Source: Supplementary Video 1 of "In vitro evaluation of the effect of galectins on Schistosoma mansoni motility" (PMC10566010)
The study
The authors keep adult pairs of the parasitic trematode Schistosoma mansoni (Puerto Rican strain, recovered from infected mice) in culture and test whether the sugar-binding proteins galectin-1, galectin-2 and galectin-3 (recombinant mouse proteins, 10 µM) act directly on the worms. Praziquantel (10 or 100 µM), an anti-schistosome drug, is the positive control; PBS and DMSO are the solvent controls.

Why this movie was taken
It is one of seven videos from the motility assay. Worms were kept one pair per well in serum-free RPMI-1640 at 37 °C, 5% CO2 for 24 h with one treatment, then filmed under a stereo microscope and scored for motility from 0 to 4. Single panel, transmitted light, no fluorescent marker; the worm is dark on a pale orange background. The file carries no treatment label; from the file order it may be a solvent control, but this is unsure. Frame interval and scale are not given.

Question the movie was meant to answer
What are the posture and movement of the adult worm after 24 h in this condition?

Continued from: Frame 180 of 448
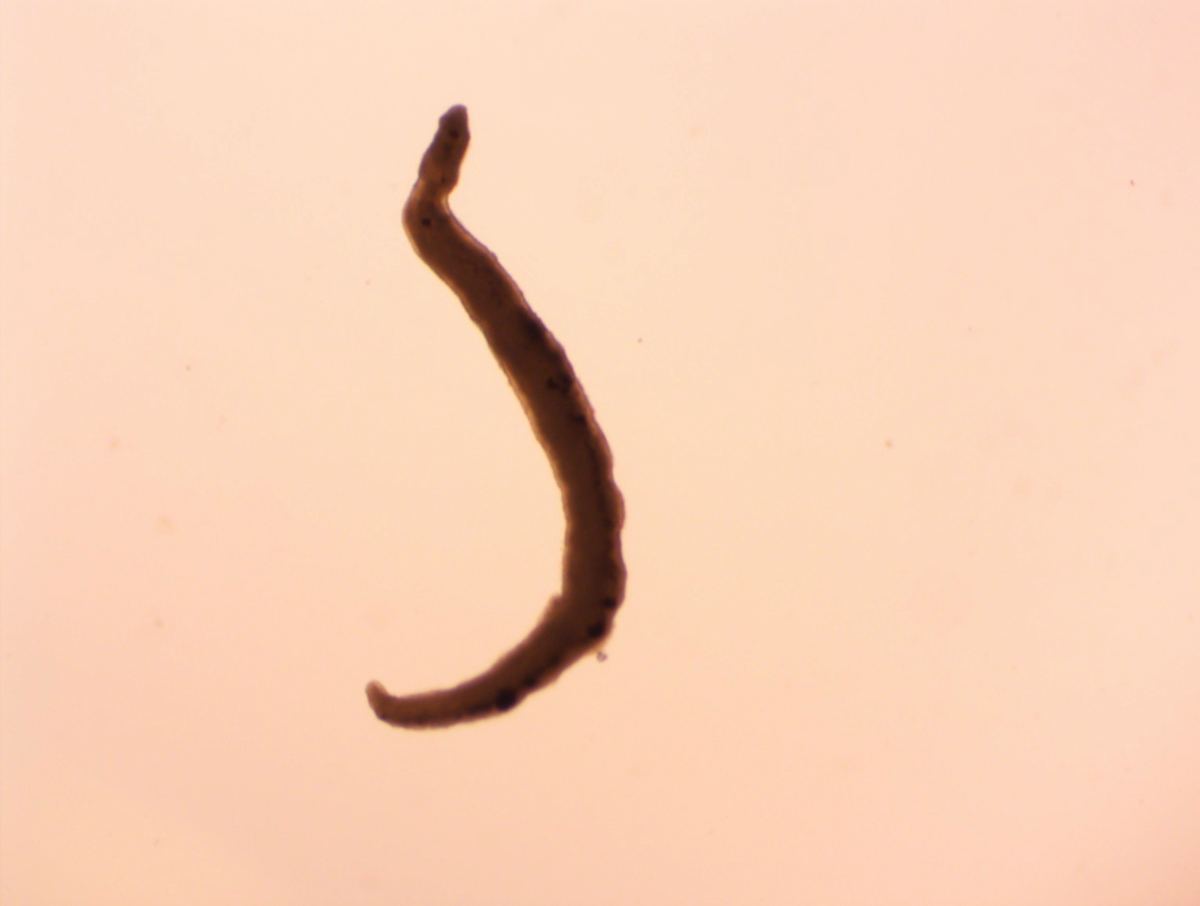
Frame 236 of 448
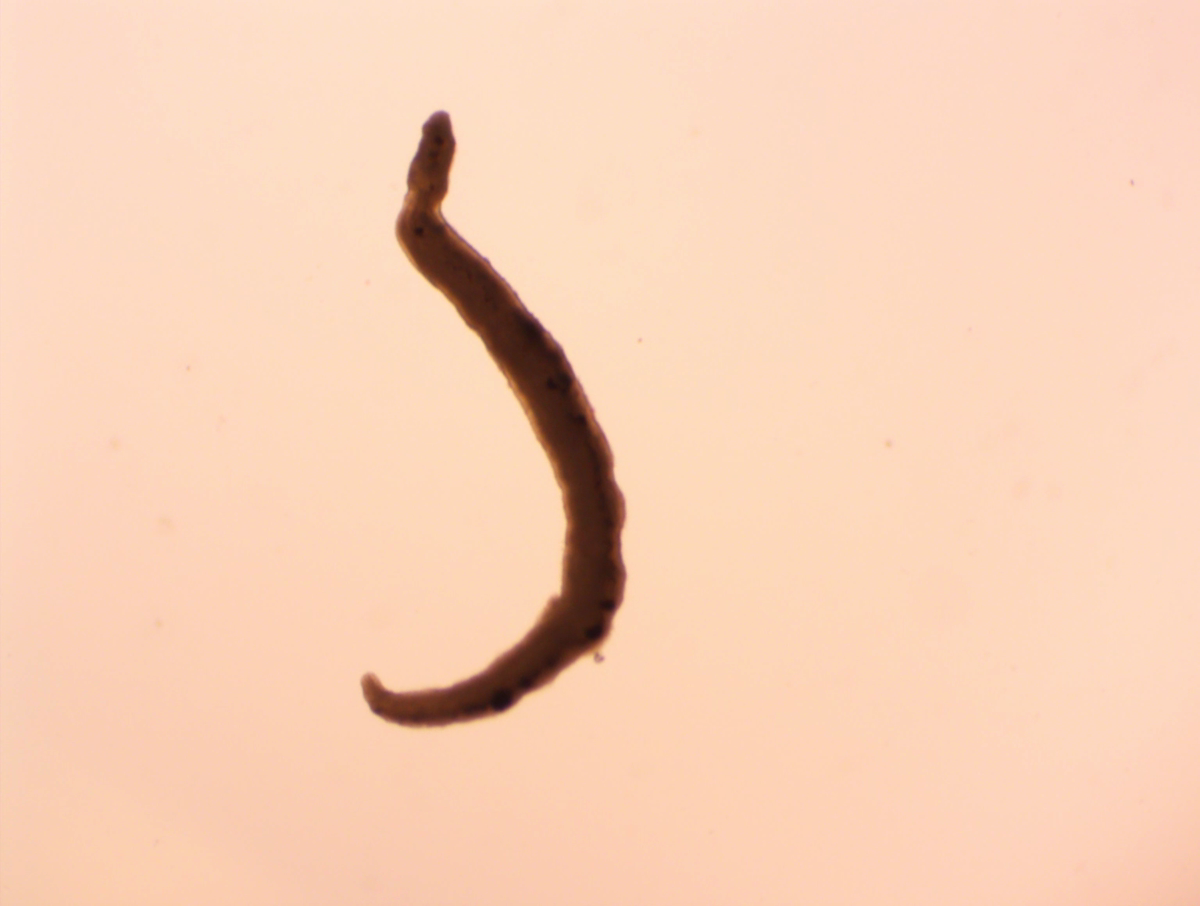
The worm makes two small inward movements of its front end instead of one steady closing. The anterior trunk leans inward by about 2 to 3 degrees, returns, and holds almost still. It then leans in again late in the interval by about 4 degrees. Pigment spacing and the rear bend stay almost fixed. The tail lifts slightly with the first nod, lowers by about 5 degrees, and lifts again with the second, so the hind end now roughly follows the front.

The two movements differ at the neck. As the first begins, the forebody swings outward by about 5 degrees while the trunk leans inward, so the neck bends sharply against the trunk before the forebody drops partly back. In the second, the forebody swings inward about twice as far as the trunk and the neck opens. Neither fits a forebody simply dragged along, which should follow the trunk and lag behind it. Both favour local changes in neck muscle tone: shortening on the side it turns toward, or release of tension opposite.

Such repeated nods could be exploratory, but no sucker attachment or crawling is visible. The quiet spell was a pause rather than loss of movement, although amplitude remains low.

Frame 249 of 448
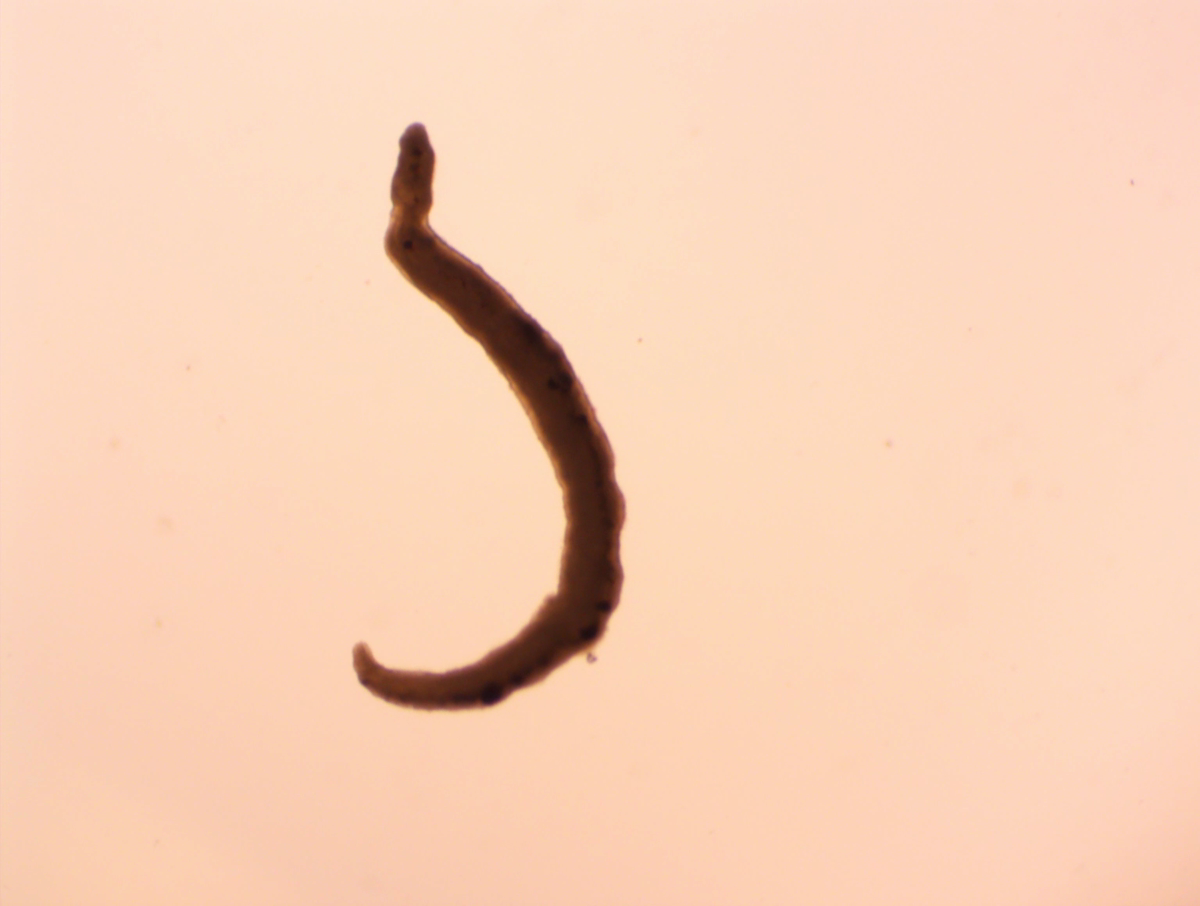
The worm now closes its C from both ends, so the small front-end nods have given way to a coordinated bend of most of the body. The movement starts slowly and gathers speed. The neck region swings inward while the tail lifts toward the head, and the anterior pigment patches in the trunk barely move.

The anterior trunk turns by roughly 7 degrees and the forebody turns with it at almost the same neck angle, so this time the forebody is probably carried along rather than bent separately. Behind the rear bend, the tail turns by about 10 degrees and keeps its hook, adding curvature along the hind trunk. Longitudinal muscles on the inner side are probably shortening in both regions together while the outer side yields. That fits shared nervous drive, although common relaxation of the outer muscles with elastic recoil remains possible.

Pigment spacing stays steady, so the worm bends without general contraction. The hind body, quiet during the nods, has clearly kept its ability to move, but the worm still makes no crawling progress.

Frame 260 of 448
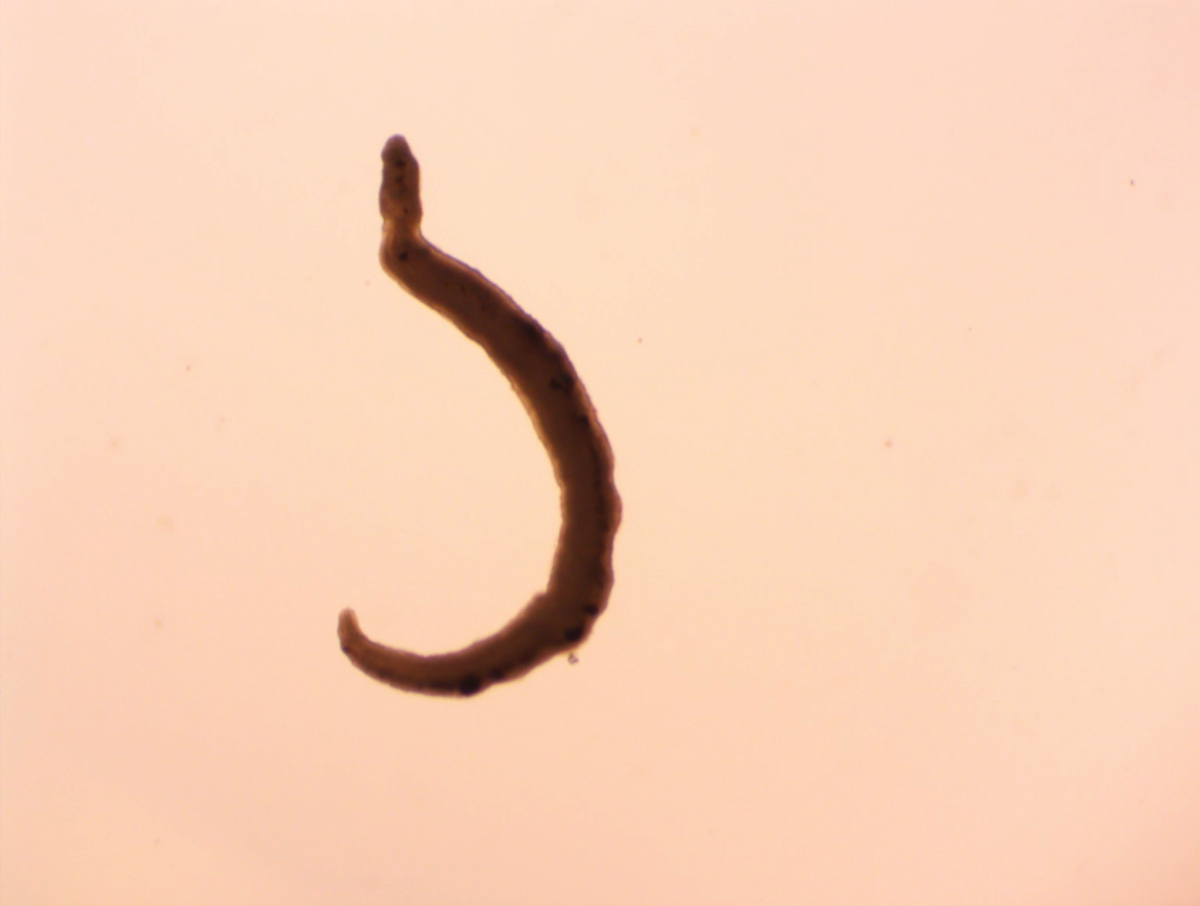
The worm keeps closing its C from both ends in one smooth movement without a pause or reversal, gathering a little speed late on. The head end swings inward and the tail lifts toward it, so the shared bending drive seen starting earlier is probably still on.

The bend is not added evenly. The trunk curves by roughly 9 degrees around the anterior pigment patches, which stay nearly fixed as the pivot. The hind trunk and tail curl further as well, while the already sharp rear bend changes little. Inner longitudinal muscles are probably shortening most in these two regions; the rear bend may be near its limit or simply less driven. The forebody turns with the anterior trunk at almost the same neck angle, so it is again probably carried along.

Both ends moving together favours near-simultaneous activation over a wave passing along the body. Pigment spacing and trunk width hold steady, so this is still bending in place, without spasm or crawling.

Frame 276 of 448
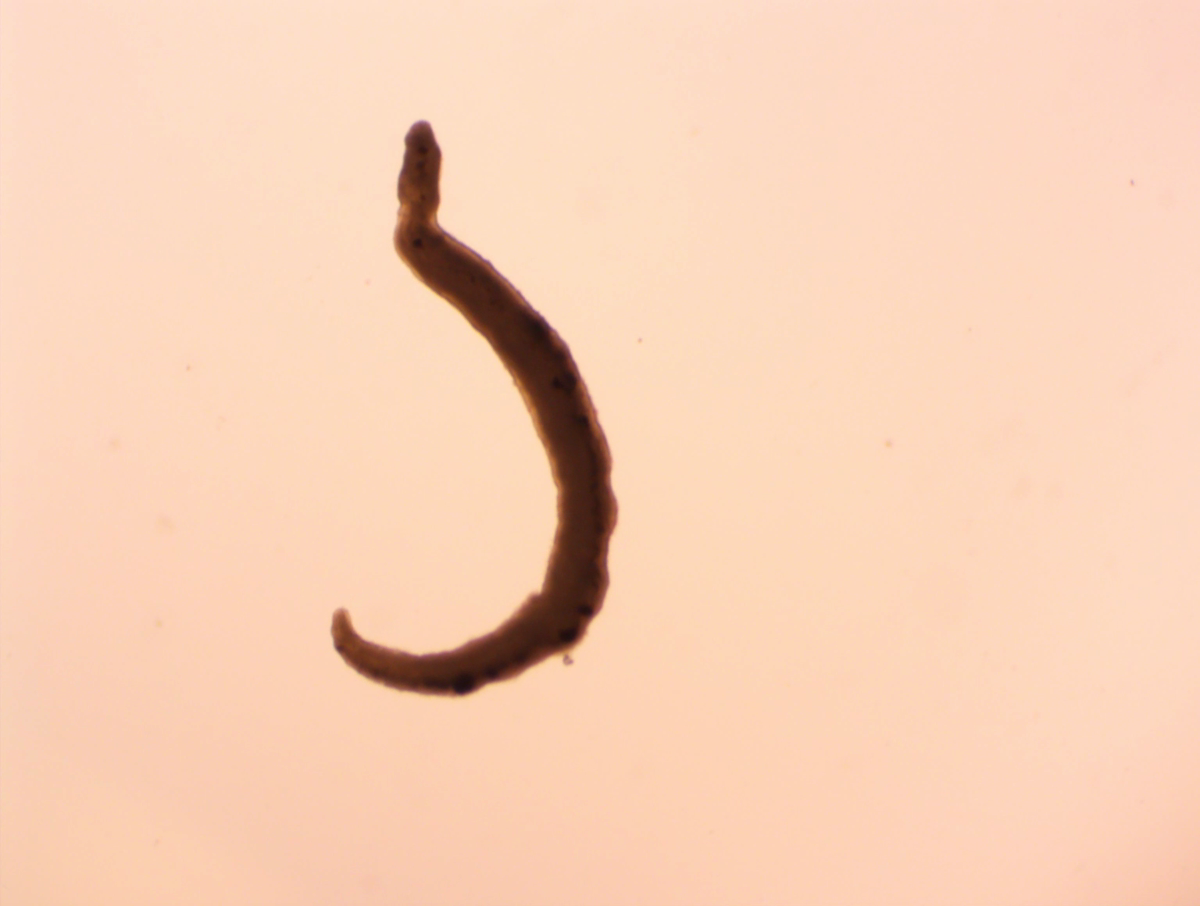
The worm ends its two-ended closing and reverses into opening. The head end moves a little further inward and the tail lifts slightly; the body then nearly stops before the head end swings outward with gathering speed and the tail lowers. Both ends turn around within one or two frames of each other, so this supports a shared change in motor drive over a bend passing gradually down the body.

The opening is stronger at the front. The anterior trunk turns outward by about 5 degrees overall, carrying the forebody with it, while the tail only returns roughly to where it began. The rear bend and tail hook persist, so the hind muscles probably keep more inward tone. Inner longitudinal muscles may be relaxing, with recoil or outer muscles straightening the body.

Steady pigment spacing again shows no general shortening. The worm can release a large coordinated bend, which argues against sustained spasm, but it still bends in place.

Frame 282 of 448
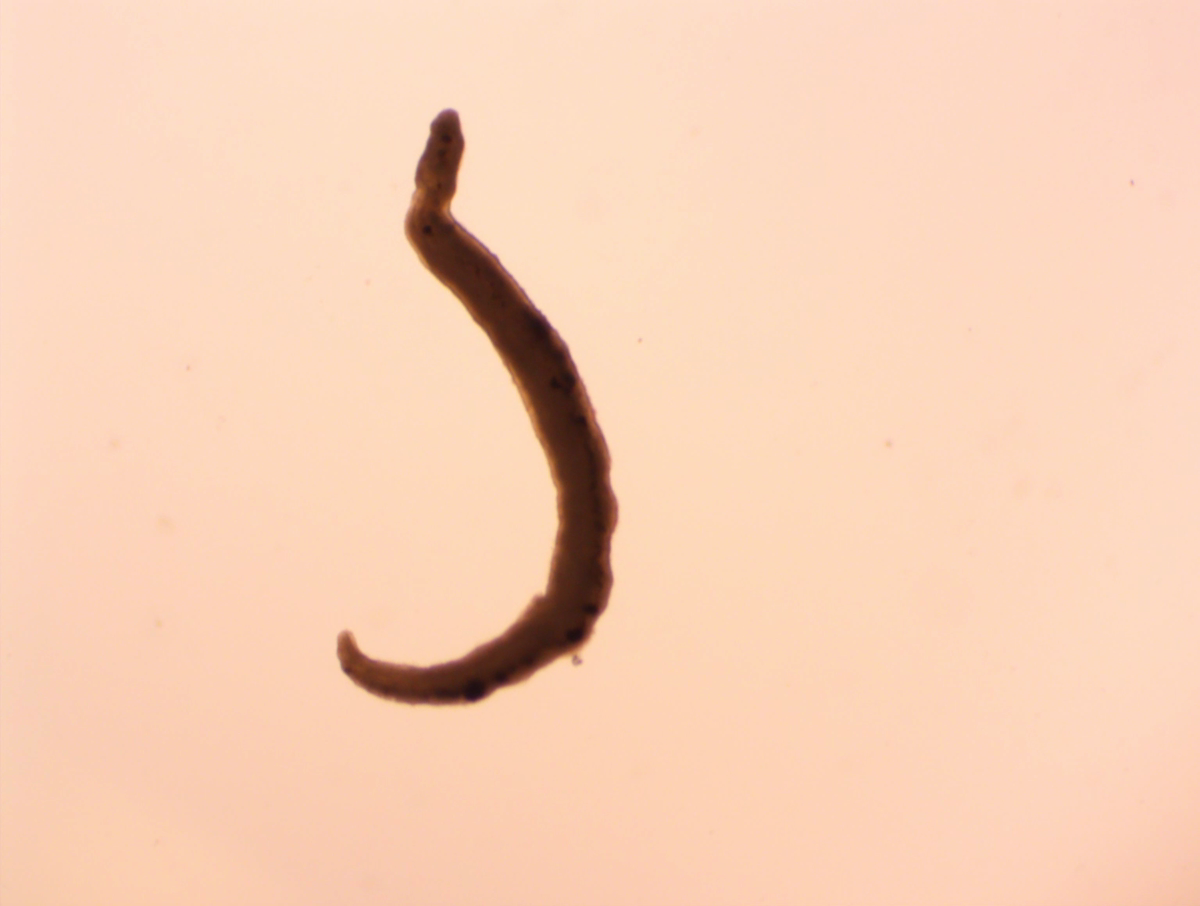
The worm keeps opening its C from both ends, at a fairly even pace with no pause or reversal. The head end swings outward and the tail lowers away from it, while the anterior pigment patches stay almost fixed as the pivot.

The anterior trunk turns outward by about 6 degrees and the forebody by about 9, so most of the forebody's movement is carried but the neck adds a small outward bend. The tail now turns by about 7 degrees, so the stronger hind tone suggested in the last note was probably temporary. The rear bend itself opens only slightly and the tail hook persists. The regions that curled most during closing are therefore the ones now unbending, which fits relaxation of their inner longitudinal muscles, with outer muscles or elastic recoil straightening the body.

Release at both ends together again favours shared motor drive over a travelling wave. Steady pigment spacing shows no general shortening, and the worm still bends in place without crawling.

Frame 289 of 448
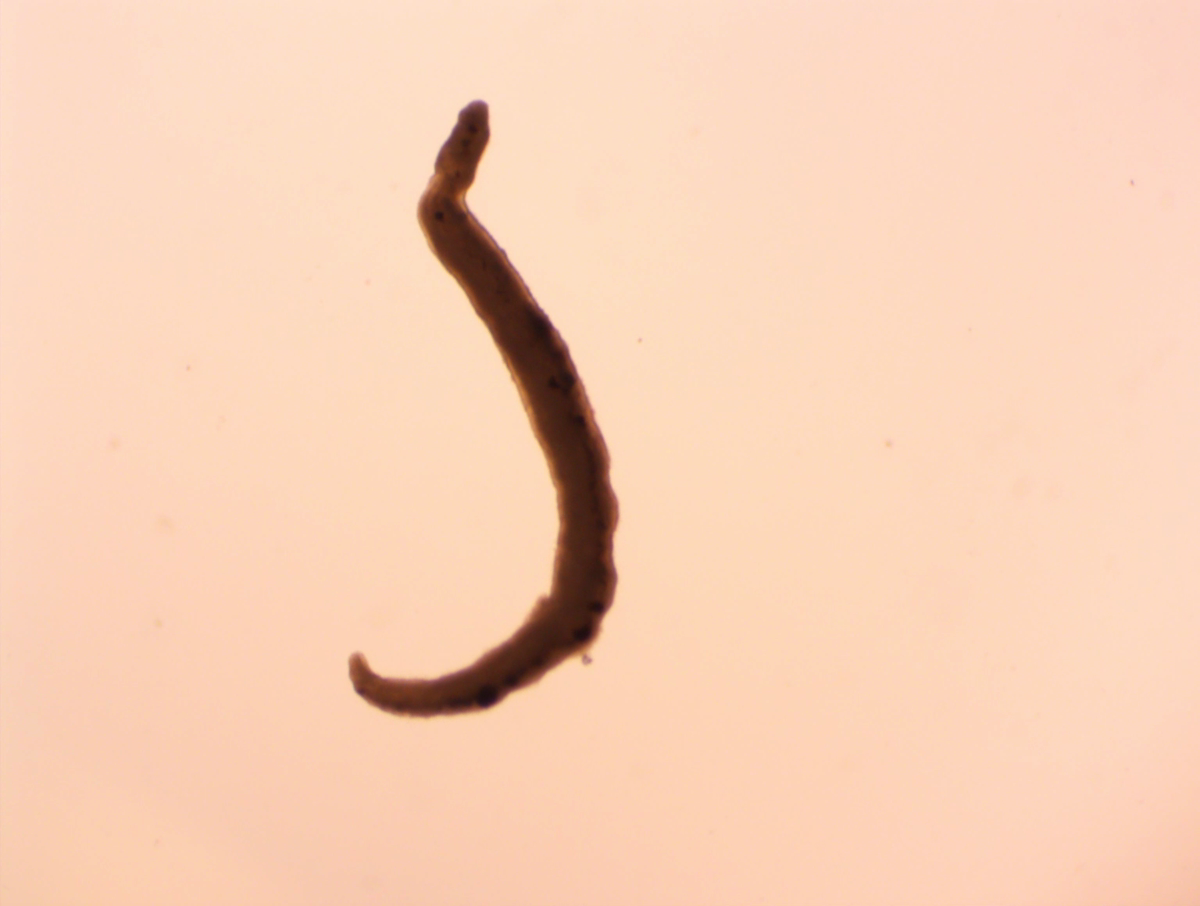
The worm carries its outward opening through at an even pace, with no pause or reversal, and the neck goes on bending with it. The anterior trunk turns outward by about 6 degrees around the pigment patches, which barely move, while the forebody turns by about 9 degrees, much the same proportion as just before. Fluid drag alone would make a passively carried forebody lag, so its steady lead suggests a local change in muscle tone: shortening on the side it turns toward, or release of tension opposite. The neck did this throughout the earlier opening too, so it probably joins the trunk in opening strokes.

Behind the rear bend, the tail swings away from the head by about 7 degrees, keeping its hook, and the bend itself opens slightly. Inner longitudinal muscles are probably still releasing along both halves, with outer muscles or recoil straightening them. Pigment spacing and trunk width hold steady, so coordinated, non-spastic bending continues without crawling.

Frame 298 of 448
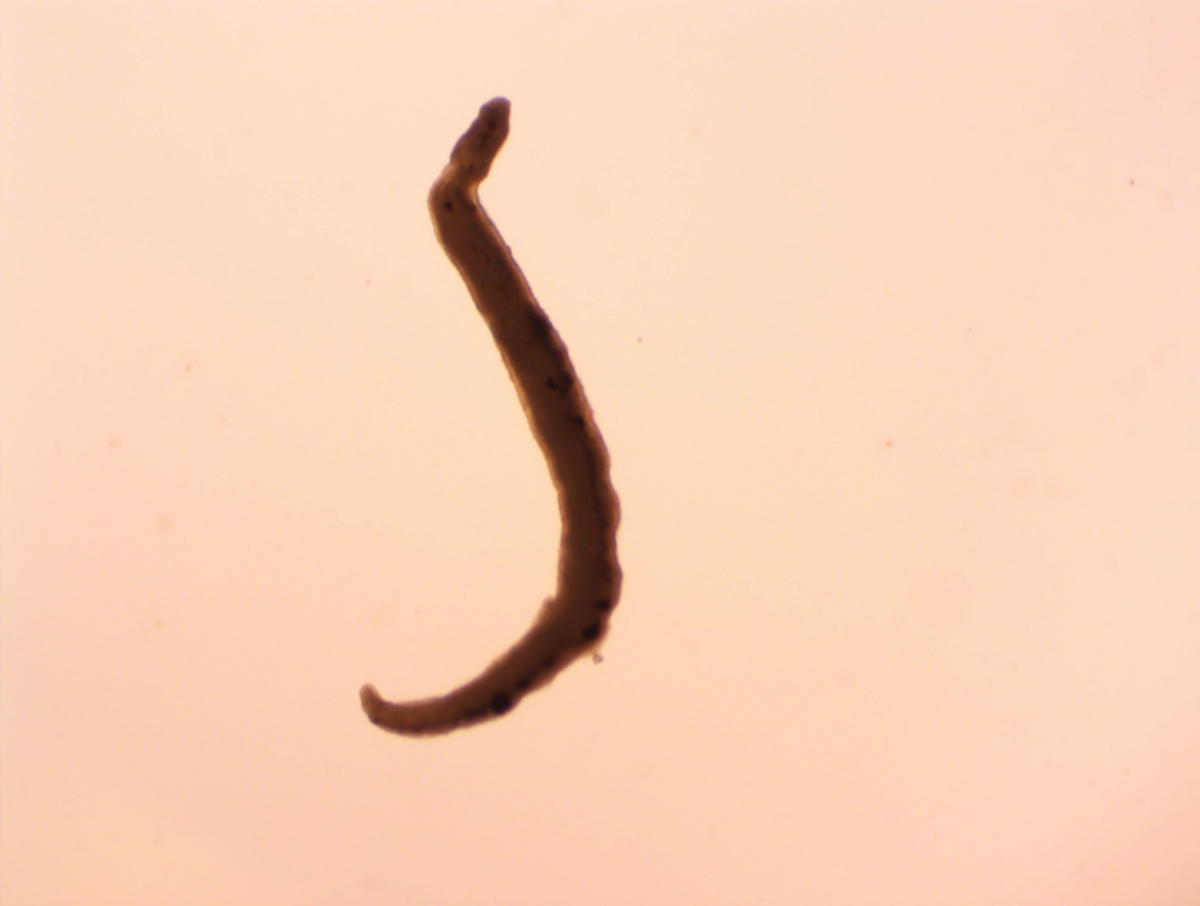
The worm is nearing the end of its opening stroke, and more of the straightening now comes from the hind body. The anterior trunk turns outward by about 5 degrees, while the tail swings away from the head by about 10 degrees. The rear bend opens by only about 2 degrees, as before, and shifts outward; most of the extra straightening lies in the hind trunk behind it. Inner longitudinal muscles there are probably still releasing, with outer muscles or elastic recoil straightening the body.

Both ends slow over the second half without reversing, the front more than the tail. The front may simply have less curvature left to lose, so this late hind contribution need not mean a wave of relaxation passing rearward. The forebody turns perhaps 2 degrees further than the trunk, weakly supporting continued neck activity, and the tail tip keeps its hook.

Pigment spacing remains nearly constant, so this is regional bending without general contraction. The hind body can clearly release its tone, which further argues against sustained spasm, but the worm still does not crawl.

